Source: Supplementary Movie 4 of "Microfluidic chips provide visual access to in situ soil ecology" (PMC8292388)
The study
The authors bury transparent microfluidic chips (silicone polymer, PDMS, on glass; internal height about 7 µm) in soil, or incubate them with soil in the laboratory, and film the natural fungi, bacteria, protists and minerals that enter.

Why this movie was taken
It is one of the example recordings of microbes and pore space in field-buried chips (Expt. 1: 64 days at 10 cm depth in a deciduous grove in Lund, Sweden). This chip was air-filled at burial. The right panel is bright-field, unstained, and appears to show one diamond-shaped widening of a 10 µm wide channel, which runs top to bottom. The left panel is the authors' drawing of the same view, with a key: chip grey (c), water light blue (w), hyphae orange (h), bacteria dark red (b). The drawing is not data. Scale bar 20 µm. The methods describe real-time video; no clock is printed and the frame interval of this file is not stated.

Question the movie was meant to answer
How do the hyphae occupy this pore and its openings, and what do the bacteria and other contents of the pore do meanwhile?

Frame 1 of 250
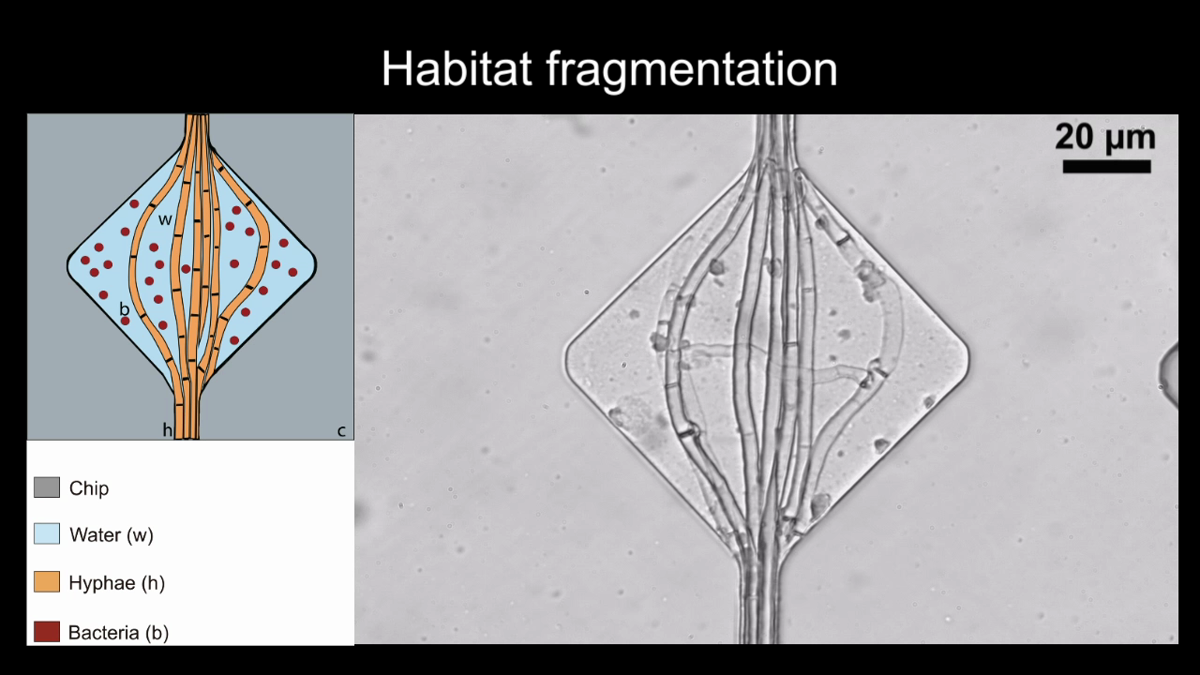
Fungal hyphae have colonised this soil-like pore as a bundle of walled tubes, filling most of the width of both narrow necks and fanning out in the wide chamber between them. A hypha grows at its tip and carries water and nutrients along its length, while septa divide it into compartments. Septa cross many of these hyphae, and at two of them a hooked side bulge arches past the septum, as a clamp connection does. That makes this probably a basidiomycete, where such clamps form as the hyphal tip divides (PMC10287680). One thinner hypha, about 3 µm wide, crosses the chamber sideways and meets an outer strand beside one of these clamps; whether it has branched there, fused or merely touches is unclear.

The chip was buried air-filled, yet the low contrast between hyphae and surroundings suits a pore now holding water. Water may have come in along the hyphae, though the frame can't show that. Small specks in the water are probably bacteria, among larger mineral or organic particles, some against hyphae, and a diffuse granular patch near one wall.

The hyphae look clear, with no obvious cytoplasm, so they may be highly vacuolated or dead and empty. The movie asks whether they still grow or transport, and whether bacteria swim freely or are confined by hyphae dividing the pore and crowding its exits. A single frame cannot separate swimming from Brownian jiggling.

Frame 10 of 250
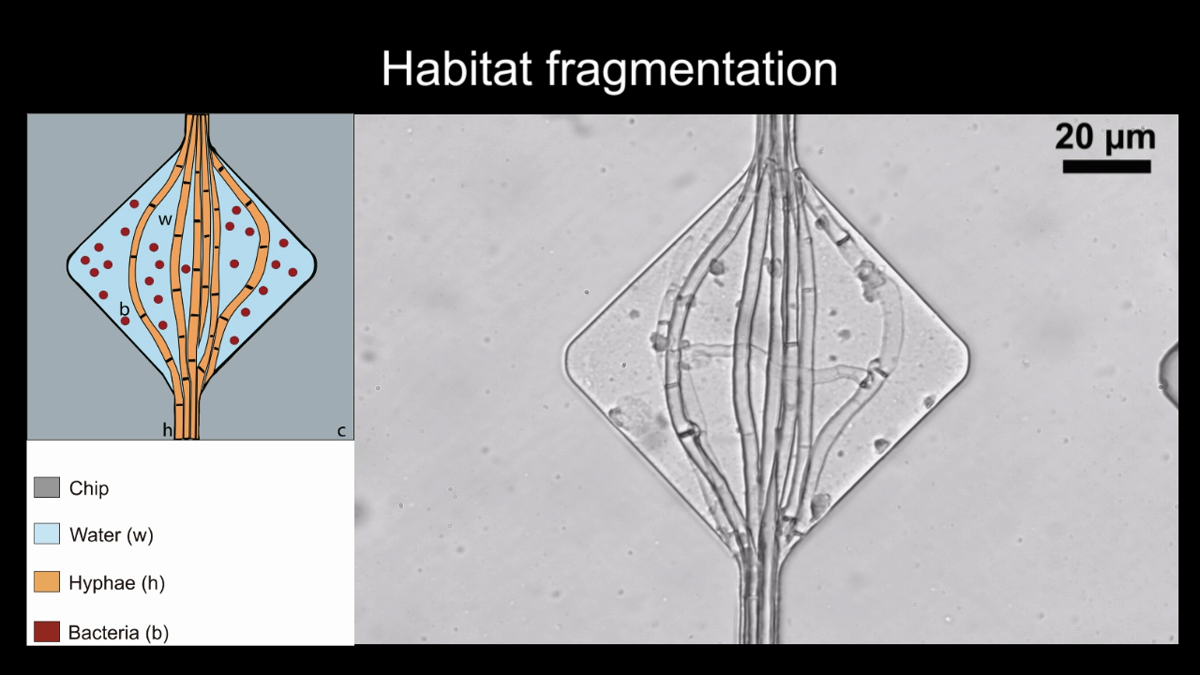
Bacteria are already swimming in the pore water while the fungus holds still. In the inner chamber beside the central strands, one small cell runs about 5 µm in a nearly straight line over some eight frames. In an outer side pocket two others travel several micrometres on different headings, whereas a current would carry neighbours the same way, and Brownian motion would not hold a straight course. Many other specks jiggle close to one spot, so the population probably mixes swimmers with non-motile or attached cells and colloids. The runs cover roughly 0.5-0.6 µm per frame. If playback is near real time, that is 12-18 µm per second, in the range of flagellated soil bacteria (17-29 µm per second in Bradyrhizobium, PMC4823718).

No hyphal tip advances, no septum or cross-link shifts, and nothing can be followed inside the clear tubes. That doesn't show that the fungus is dead: ten frames probably last under a second, and even fast-growing hyphae, at micrometres per minute in other fungi, would extend too little to see. The larger particles also keep their places, so no strong current is sweeping the pore; they are probably stuck to hyphal walls or to the chip's floor and roof.

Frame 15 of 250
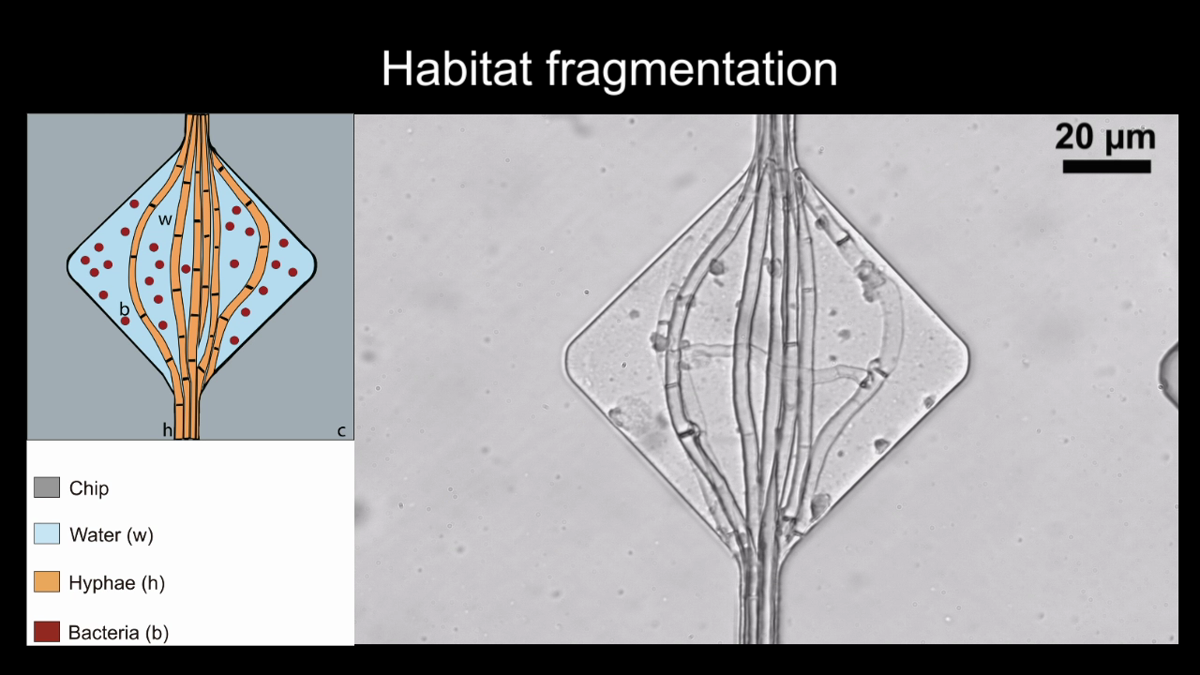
Bacteria keep swimming through a fungal framework that stays put. The cell in the inner chamber holds its straight course for about another 3 µm, toward the cross-hypha, and two cells in the outer pocket approach to within about 3 µm of each other from different sides. Swimming fits this better than drift in a shared current. The larger pore contents do not move, and a short rod a couple of micrometres long beside one particle has a bacterium's size but stays there, so it could be an attached cell or just debris.

The standing hyphae show how the pore might be divided for these swimmers. Most are about 3-4 µm wide by the scale bar, roughly half the chip's 7 µm internal height, and some strands that blur where they overlap sharper ones probably lie at another depth. A single hypha therefore need not seal the chamber from floor to roof, and bacteria could pass above or below it. The necks, where hyphae pack together, are likelier barriers, but in these few frames no cell is stopped or gets through.

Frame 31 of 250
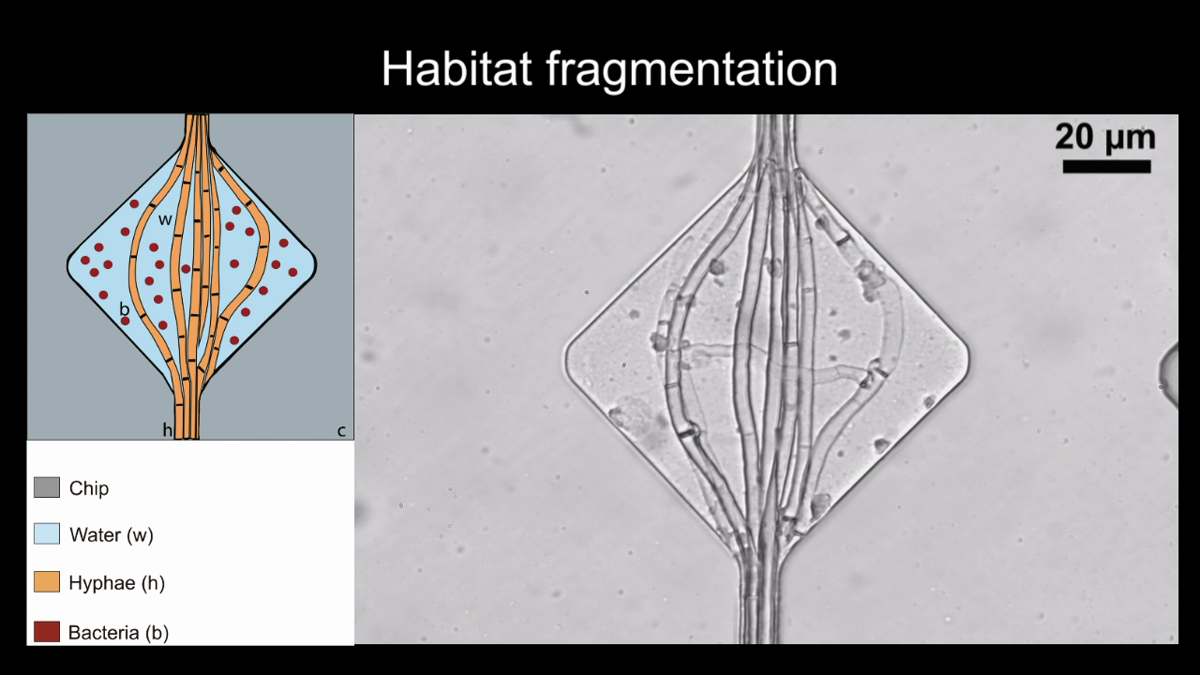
A bacterium now gets past a hypha. In the chamber between the central bundle and an outer strand, a cell comes up to the thin cross-hypha, appears over its lumen, and emerges on the other side within about ten frames. It must have passed above or below, because the cross-hypha, about 3 µm wide in a 7 µm high chamber, leaves room. On the other side of the bundle the cell that ran straight across the inner chamber reaches the same cross-hypha by frame 19 and then lingers at its near wall for about ten frames. A thin hypha can therefore slow one swimmer and let another through.

The hyphae, septa and larger particles hold their places. If this is near real time, a free particle 1-2 µm across should wander by roughly half a micrometre or more, so the still ones are probably stuck to the glass, roof or hyphal walls, or held in a gel. Some may be dirt on the chip, since similar blurred specks lie outside the pore.

One outer hypha differs along its length: between a particle clump and a dark septum its walls are faint, while beyond the septum they are sharper. That stretch could be an emptied compartment, since damaged fungi plug septa (PMC2695808), but it may simply lie at another depth.

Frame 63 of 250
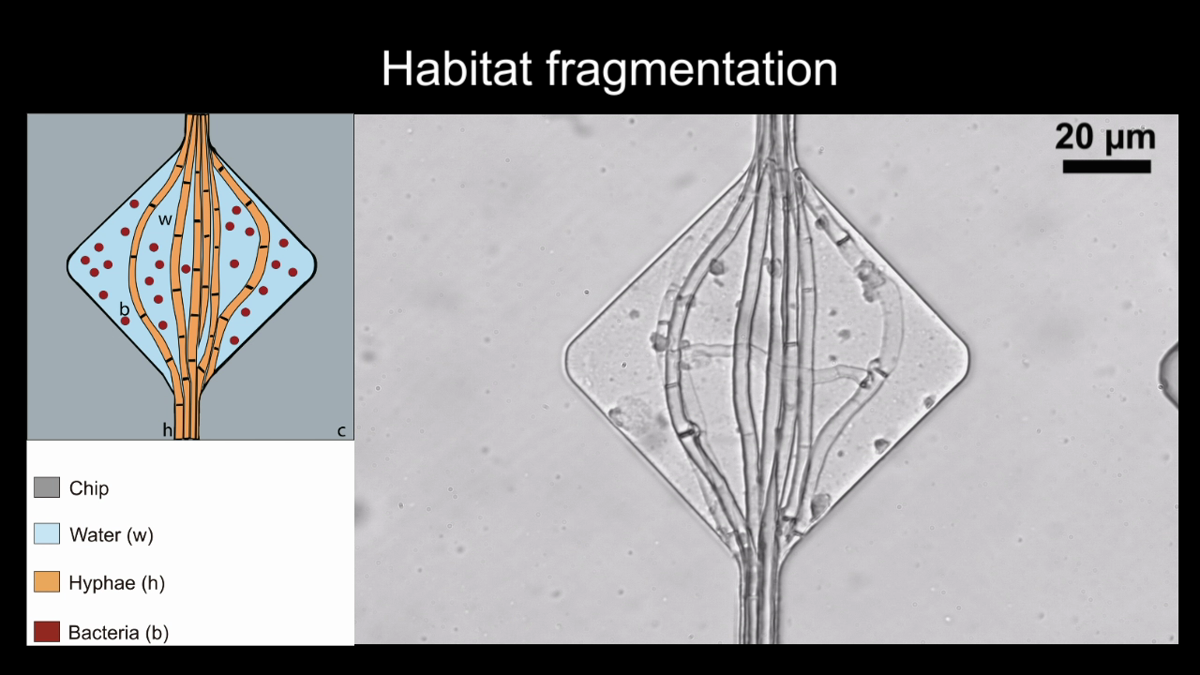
Hyphae are now steering and holding bacteria. The cell that passed the cross-hypha reaches the outer strand, runs along its wall for several micrometres into the narrow angle where this strand meets the central bundle, and lodges there by frame 49, where it stays. On the opposite outer strand another cell sits against the wall for about ten frames and then leaves by frame 42, back into the chamber it faces. A third runs about 6 µm to the edge of a central strand. Swimming cells often stay near surfaces because drag against a wall holds and turns them; here sticky walls or a dead-end gap could do the same.

The fungus itself shows no growth, and its clear tubes hold too few markers to reveal moving fluid, though in other fungi organelles can stream at micrometres per second. A rounded outline within one central hypha, perhaps a vacuole or just an overlapping edge, keeps its place. The cross-hypha meets the outer strand beside its dark, clamped septum. Branches often arise near septa, so it may be a branch, though fusion or simple contact would look similar.

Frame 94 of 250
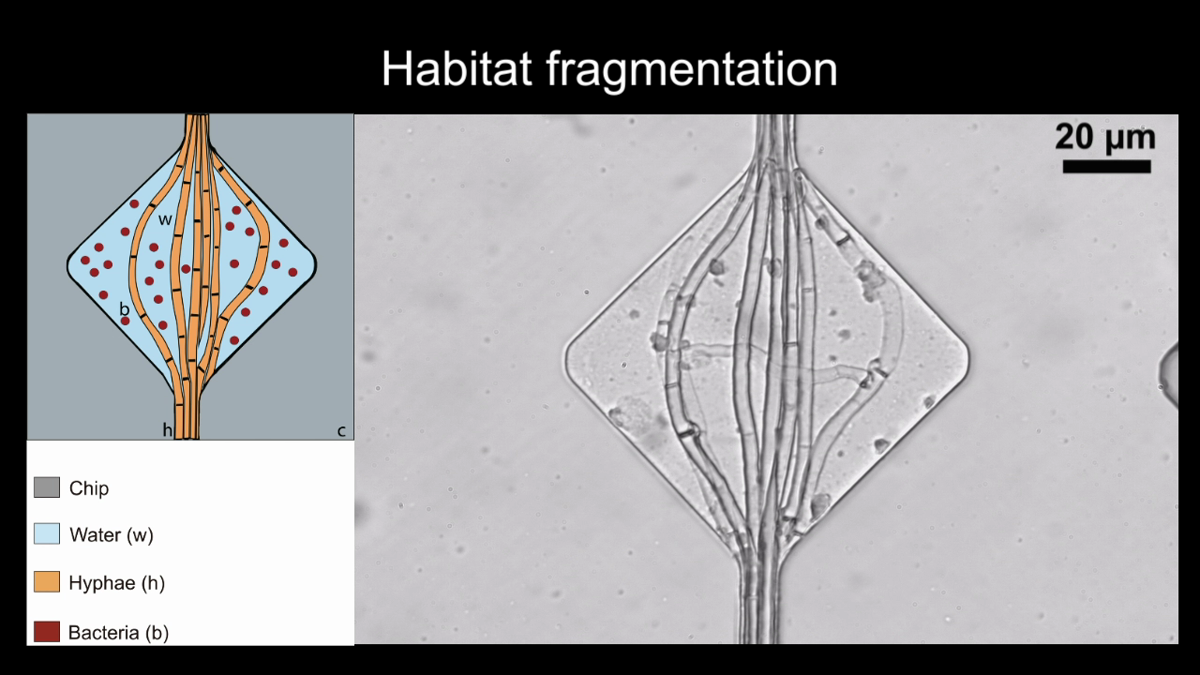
Bacteria alternate between resting against hyphae and swimming off. The cell lodged in the angle between the outer strand and the central bundle stays there until about frame 83 and can't be followed afterwards. On the other side of the bundle a cell sits at the wall of a central strand around frames 72-77, then leaves and moves 2-3 µm alongside it by frame 90, still in the same chamber. Such pauses would lengthen the time bacteria spend beside the fungus, where any exudate would be most concentrated, although the frames show neither exudates nor attraction. The hyphae, septa and cross-hypha hold their places.

The granular patch near the side wall also keeps its outline and texture. It could be a bacterial microcolony held in secreted polymer, an organic-mineral aggregate, or a resting or dead protist. An active amoeba might change shape or shift granules inside itself, and this patch shows neither, although about a second of near real-time video would be too short to rule out slow creeping.

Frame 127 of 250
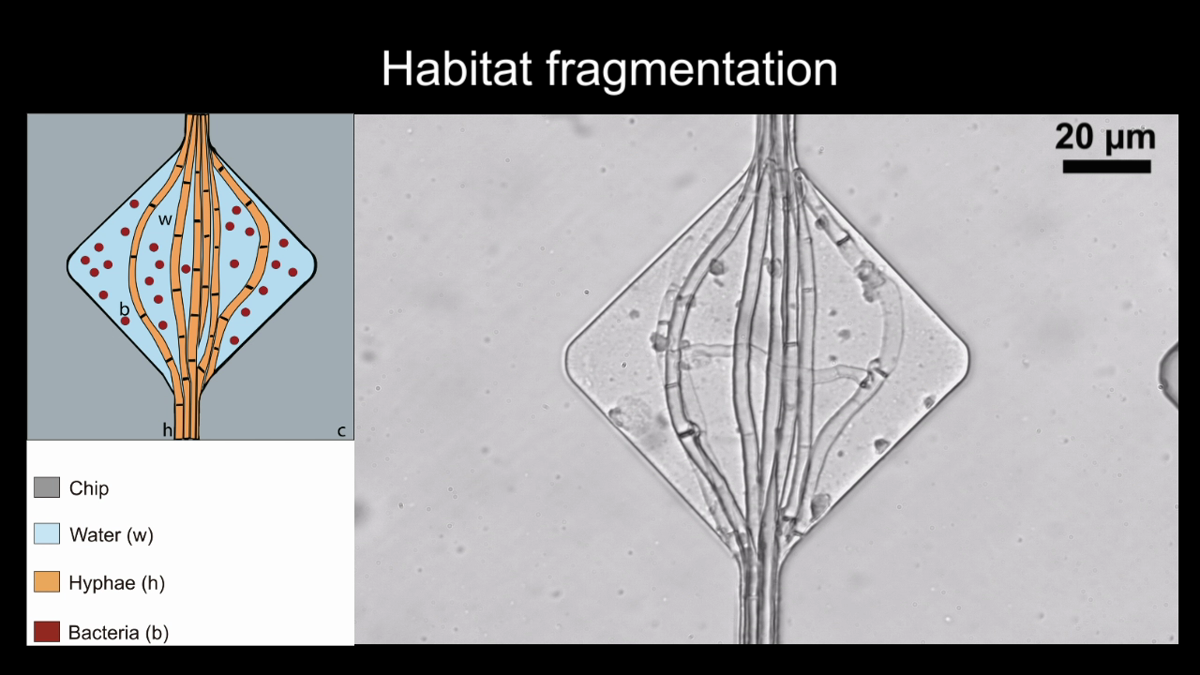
A bacterium that has been held against a central strand frees itself and swims back into the water. It rests at the hyphal wall from about frame 98 to 108, departs by frame 110, and curves 8-9 µm across the inner chamber by frame 126 without passing the strand. In the opposite outer pocket another cell runs about 6 µm toward the corner, away from the hyphae. Neighbouring specks do not move with either, so both are probably swimming. The hyphae, septa and larger particles do not shift.

The standing network sets the kind of habitat these swimmers have. The outer hyphae bow into the chamber but reconverge at the far neck without entering the side corners, leaving hypha-free pockets roughly 15-25 µm wide between the outermost strands and the corners. Small dissolved molecules should diffuse across such a pocket in about a second and could pass above, below or between the hyphae. Any fragmentation would therefore restrict cells more than solutes, so bacteria in separate pockets could still share nutrients or fungal exudates. That is inference: the movie shows no solutes.

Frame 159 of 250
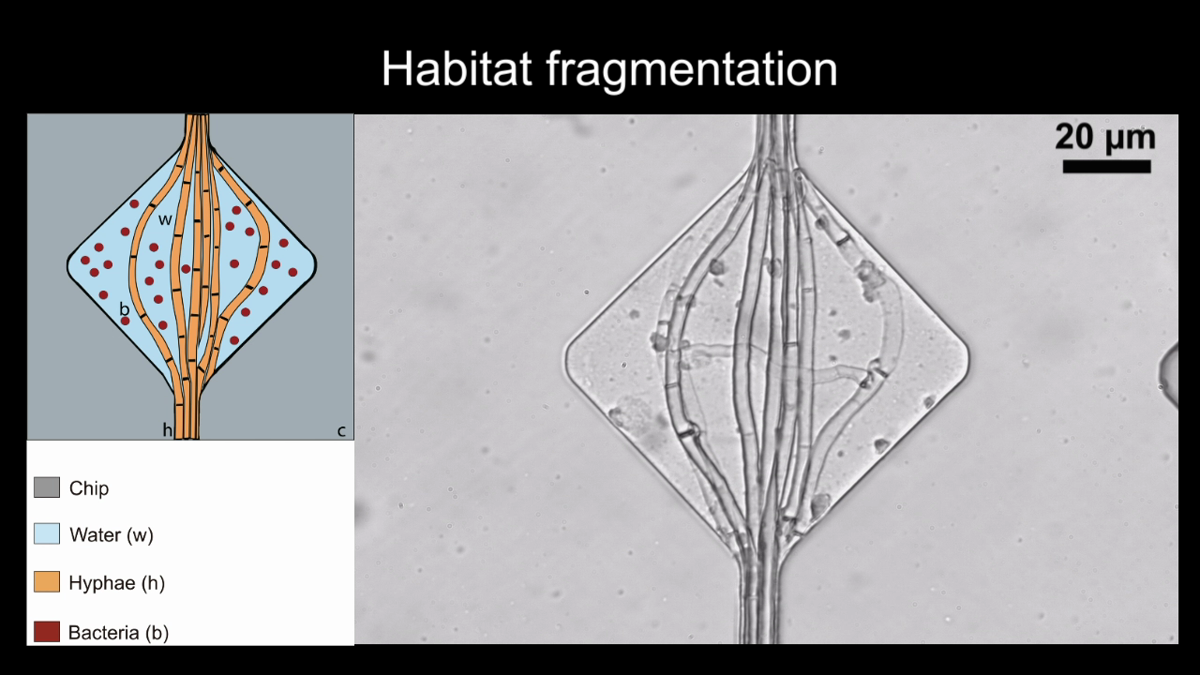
An outer hypha turns a bacterium back. The cell crosses the inner chamber to this strand, slides along its inner wall around frames 134-136, and by frame 140 is heading back into the same chamber. This is habitat fragmentation at the scale of one cell: the 3-4 µm thick strand, perhaps lying against floor or roof, acts as a wall at that spot, though it may still be passable elsewhere. Another cell runs about 7 µm in a straight line toward the central strands and arrives at their edge near frame 154.

The fungus again holds its form, with no hypha growing, no septum changing and no large particle leaving its place. The short rod also keeps its position and angle, which again fits a stuck cell or debris rather than a free swimmer. In the pockets, many specks stay within about a micrometre of one spot while they flicker in and out of focus. The moving specks are seen only in the pore, never over the solid chip beside it, so they belong to the pore water; those that merely jiggle could be non-motile cells or colloids in Brownian motion.

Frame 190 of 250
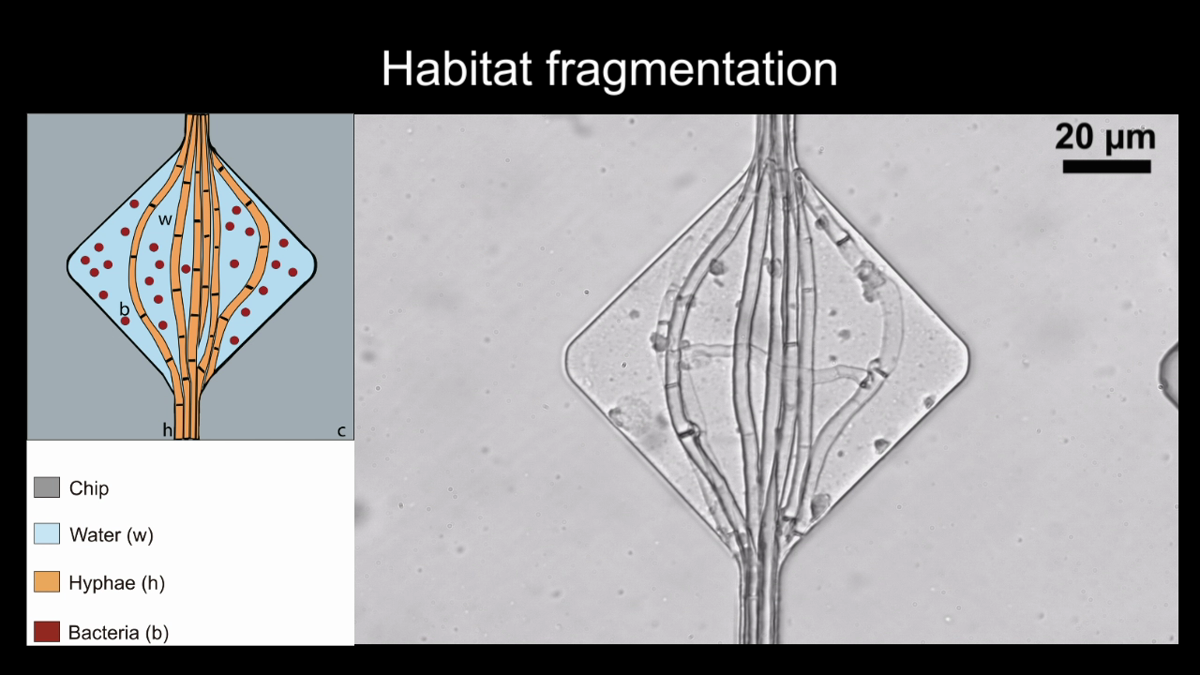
A bacterium follows the outer side of an outer strand. Between frames 164 and 171 it runs about 4 µm alongside the hyphal wall, on the pocket side, and toward the end of this interval a cell rests against the wall near the same spot. Neither passes through to the inner chamber, so from the pocket side too the strand behaves as a boundary for the cells that can be followed. The fungus and the larger pore contents show no visible change.

The fixed network offers a clue about how open its partitions are. The cross-hypha continues as faint walls through the central bundle and emerges on the other side, ending at the opposite strand's clamped septum. It probably passes above or below the bundle, so when it grew, the bundle did not fill the chamber from floor to roof there. A gap that admitted a hypha about 3 µm wide should also have admitted many bacteria, but stacked on a strand 3-4 µm thick it now fills most of the 7 µm height at the crossing. If the bridge is fused at both ends, it could also have carried water and nutrients between strands, but neither fusion nor transport is visible.

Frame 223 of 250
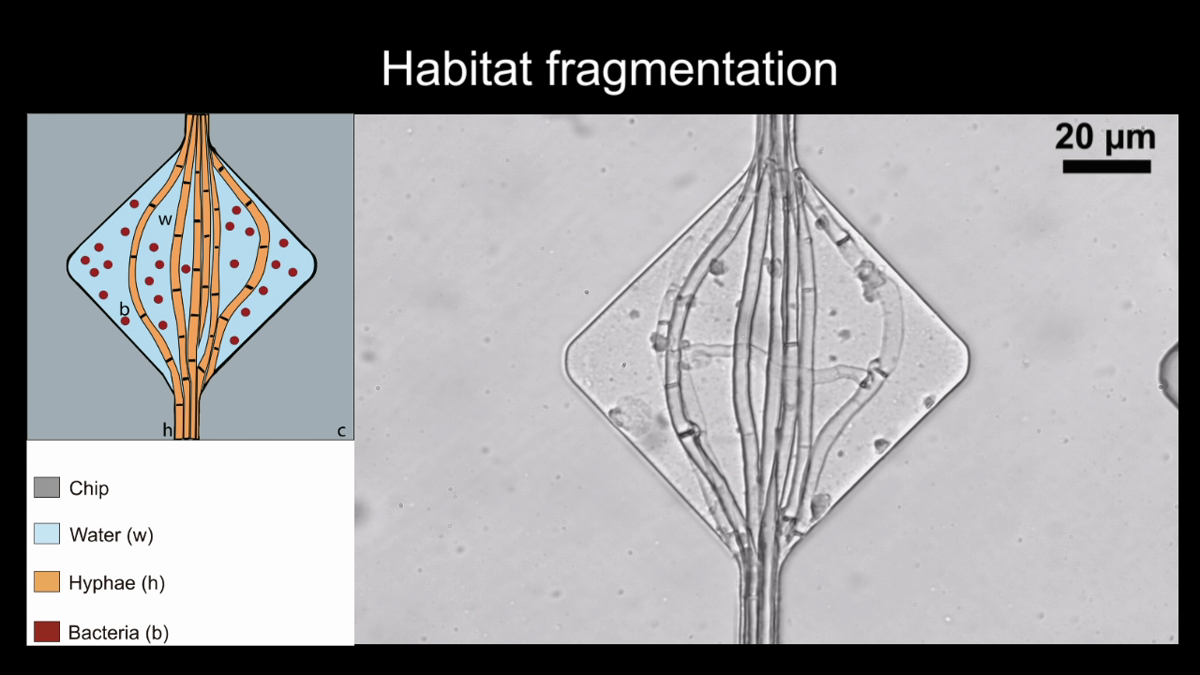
A hyphal wall detains another bacterium. The cell resting on the pocket side of the outer strand stays there until about frame 204, then shifts about 2 µm along the wall by frame 211, and another cell in the same pocket moves about 3 µm through open water. Neither crosses the strand. The hyphae, septa and larger particles show no visible change.

The pore's water also seems stable. Swimming cells need liquid, and no curved air-water boundary appears in the corners or between hyphae, so the bacteria have a continuous water body rather than only thin films along the hyphal walls. A rounded edge at the border of the field, probably the corner of a neighbouring pore, has a much thicker, darker outline than this pore's thin walls, as expected if it still holds air, which bends light more strongly. In another recording from the same experiment, boundaries between air and water are similarly thick and dark, while chip walls against water are thin.

If so, wetting was patchy. That would fit hyphae helping to bring water into this pore, but soil water could have entered through one channel and not the next, and we cannot see whether the neighbour contains hyphae.

